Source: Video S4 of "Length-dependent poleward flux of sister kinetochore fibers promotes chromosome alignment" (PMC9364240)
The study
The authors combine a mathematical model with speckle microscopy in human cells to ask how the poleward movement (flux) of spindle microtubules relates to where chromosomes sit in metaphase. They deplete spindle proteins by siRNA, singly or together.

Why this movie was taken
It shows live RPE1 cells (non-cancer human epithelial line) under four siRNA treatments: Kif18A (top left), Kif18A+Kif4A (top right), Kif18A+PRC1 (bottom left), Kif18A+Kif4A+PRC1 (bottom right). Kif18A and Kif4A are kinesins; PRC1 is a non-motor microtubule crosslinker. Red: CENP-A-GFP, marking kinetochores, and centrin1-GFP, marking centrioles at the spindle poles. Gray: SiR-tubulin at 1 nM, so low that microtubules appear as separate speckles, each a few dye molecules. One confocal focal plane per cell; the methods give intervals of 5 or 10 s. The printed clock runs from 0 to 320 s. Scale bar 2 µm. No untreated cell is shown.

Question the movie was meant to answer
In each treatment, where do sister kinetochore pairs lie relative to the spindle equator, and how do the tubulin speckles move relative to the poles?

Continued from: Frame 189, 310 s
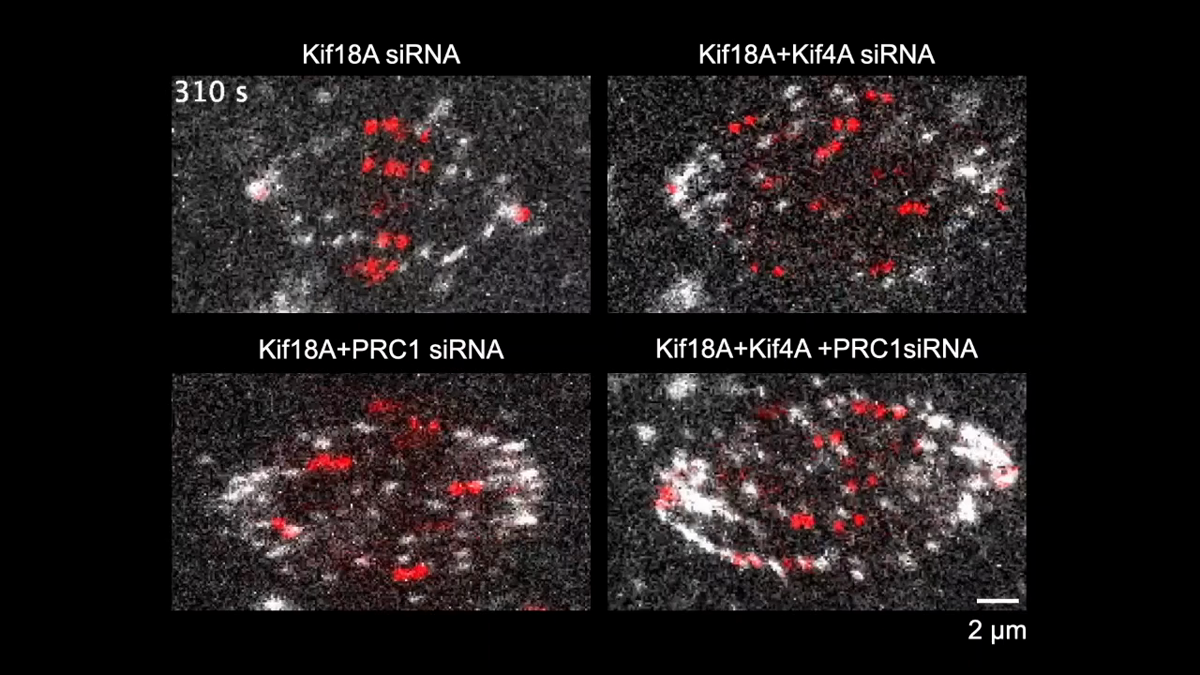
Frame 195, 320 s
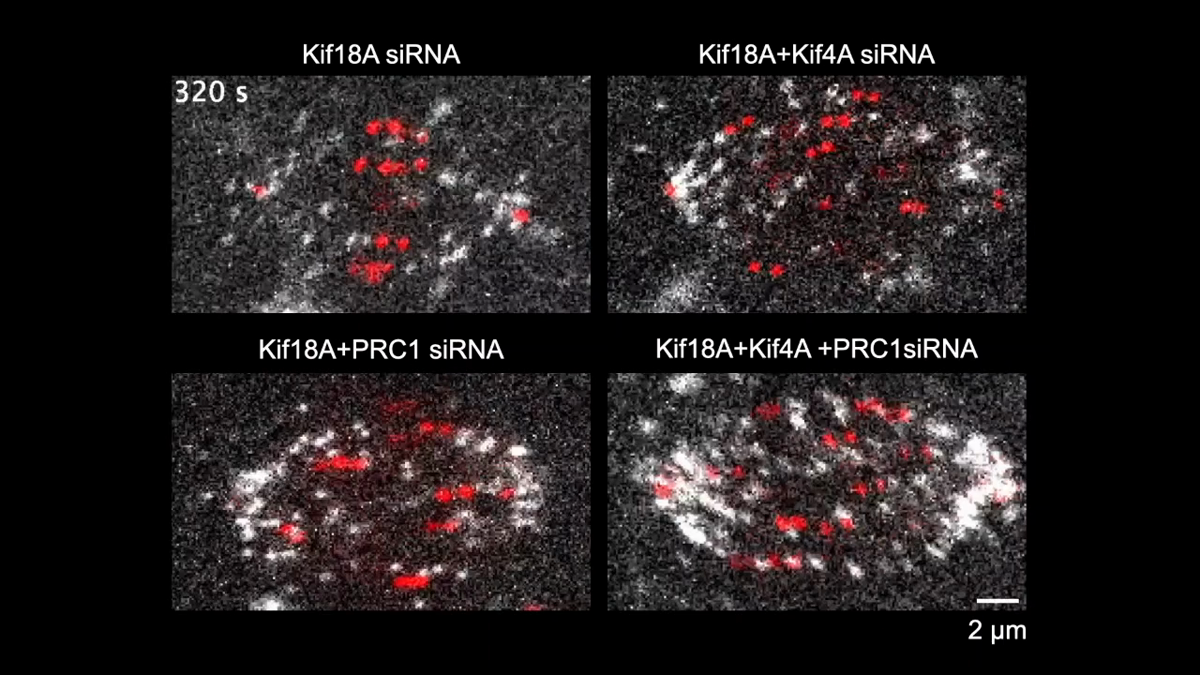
The sister pairs end the movie as they began: banded after Kif18A depletion alone and scattered in all three combined depletions. In the triple-depleted cell, the poles stay nearly still while an upper-central pair moves about 0.7 µm rightward and two lower pairs move about 0.5 µm leftward, one to the midpoint, the other farther off-centre. A left pair now comes into focus about 5 µm from the midpoint.

After Kif18A+PRC1 depletion, the lowest pair stops about 1 µm short of the midline. An upper-left and a right-hand pair each move about 0.5 µm inward, while the upper-right pair moves outward. After Kif18A+Kif4A depletion, the top pair moves 0.6 µm inward; a lower-right pair disappears from focus.

The Kif18A-only band stays within about 2 µm of the midpoint, with shifts under 0.5 µm. Single speckles still cannot be followed, but averaged over 0-320 s the speckles drift away from the equator in both halves of all four spindles, at roughly 0.4-1 µm/min, so microtubules are still fluxing poleward in every cell. The positions fit overlap proteins helping to centre chromosomes; slower flux as the reason is not shown here.

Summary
Each spindle positions bioriented sister kinetochores by balancing shortening and growth of opposing kinetochore fibres. In human cells, overlap proteins such as PRC1 and Kif4A act on bridging fibres, while Kif18A damps plus-end dynamics and also limits bridging overlap length (PMC7924949). With Kif18A depleted alone, in-plane kinetochores stay banded, on average about 1 µm from the pole midpoint and mostly within 2-2.5 µm from 0 to 320 s, apart from a dim off-centre pair near 200-220 s. All three combined depletions start scattered and remain so, averaging 2.3-2.8 µm. After Kif18A+PRC1 depletion, pairs run at 3.5-5 µm/min and cross the midline (30-80 s, 160-180 s), then partly return (60 s, 200 s, 290 s). The triple-depleted cell gathers some pairs by 80-90 s, loses them from 120 s, and regathers a few at 290 s without forming a plate. Kif18A+Kif4A pairs make fewer long runs, near 3 µm/min (90 s), and share a shift at 270 s. Movement therefore persists when overlap proteins are depleted. Displaced pairs still drift inward on average, but the pull grows less with distance: about 15% of the offset per 20 s in the Kif18A-only cell against 3-9% in the others.

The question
Kinetochore position is clear: pairs lie near the equator after Kif18A depletion and spread along the spindle in each combined depletion, some 4-5 µm from the midpoint (0, 80, 160, 230 and 320 s). Scaled to half-spindle length, the mean offset is about 15% against 31-35%. The three combined depletions cannot be ranked, with one cell and one focal plane each, and with poles estimated from the spindle ends for much of the Kif18A+PRC1 record.

Speckle motion is answered only on average. Individual speckles cannot be matched reliably, but over the whole movie the speckles drift poleward in both halves of every spindle: about 0.4 µm/min after Kif18A depletion, 0.4-0.8 µm/min with Kif4A or Kif4A+PRC1 also depleted, and 0.7-1.2 µm/min, least certain, with PRC1 also depleted. These averages mix kinetochore, bridging and slow or stationary speckles, so they probably understate flux and cannot rank treatments. Flux therefore continues in all four cells; this movie does not itself show it slower where chromosomes scatter. PRC1 loss alone is reported not to slow flux (PMC9640188) but to lengthen overlaps and widen the plate (PMC7924949), so altered overlaps could scatter chromosomes too. Without an untreated cell, Kif18A's own effect cannot be judged.

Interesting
1. The combined-depletion spindles are longer, roughly 14.5-16.5 µm between poles against 12.5 µm after Kif18A depletion alone (0, 320 s). In HeLa cells, losing Kif18A by itself lengthens spindles by nearly 4 µm (PMC7924949), so the short, well-aligned Kif18A-only cell may keep some Kif18A, or RPE1 cells may differ. Longer spindles may also centre less well. Confidence is low. Test with 3D lengths and protein levels in many cells, including controls and rescues.

2. One Kif18A+PRC1 pair stays about 2-3 µm from the left pole throughout while others move. It could have a faulty attachment, or be bioriented but trapped off-centre. Its persistence is fairly certain, its cause unknown. Test with fixed-cell fibre imaging, Mad1 staining and laser cutting of either fibre.

3. Several pairs sometimes move together while the poles hold nearly still (triple depletion, 160 s; Kif18A+Kif4A, 270 s). Neighbouring fibres may be mechanically coupled even with PRC1 depleted, though chance is possible. Confidence is low. Test by 3D tracking of velocity correlation against distance, compared with shuffled tracks, and by measuring residual PRC1.

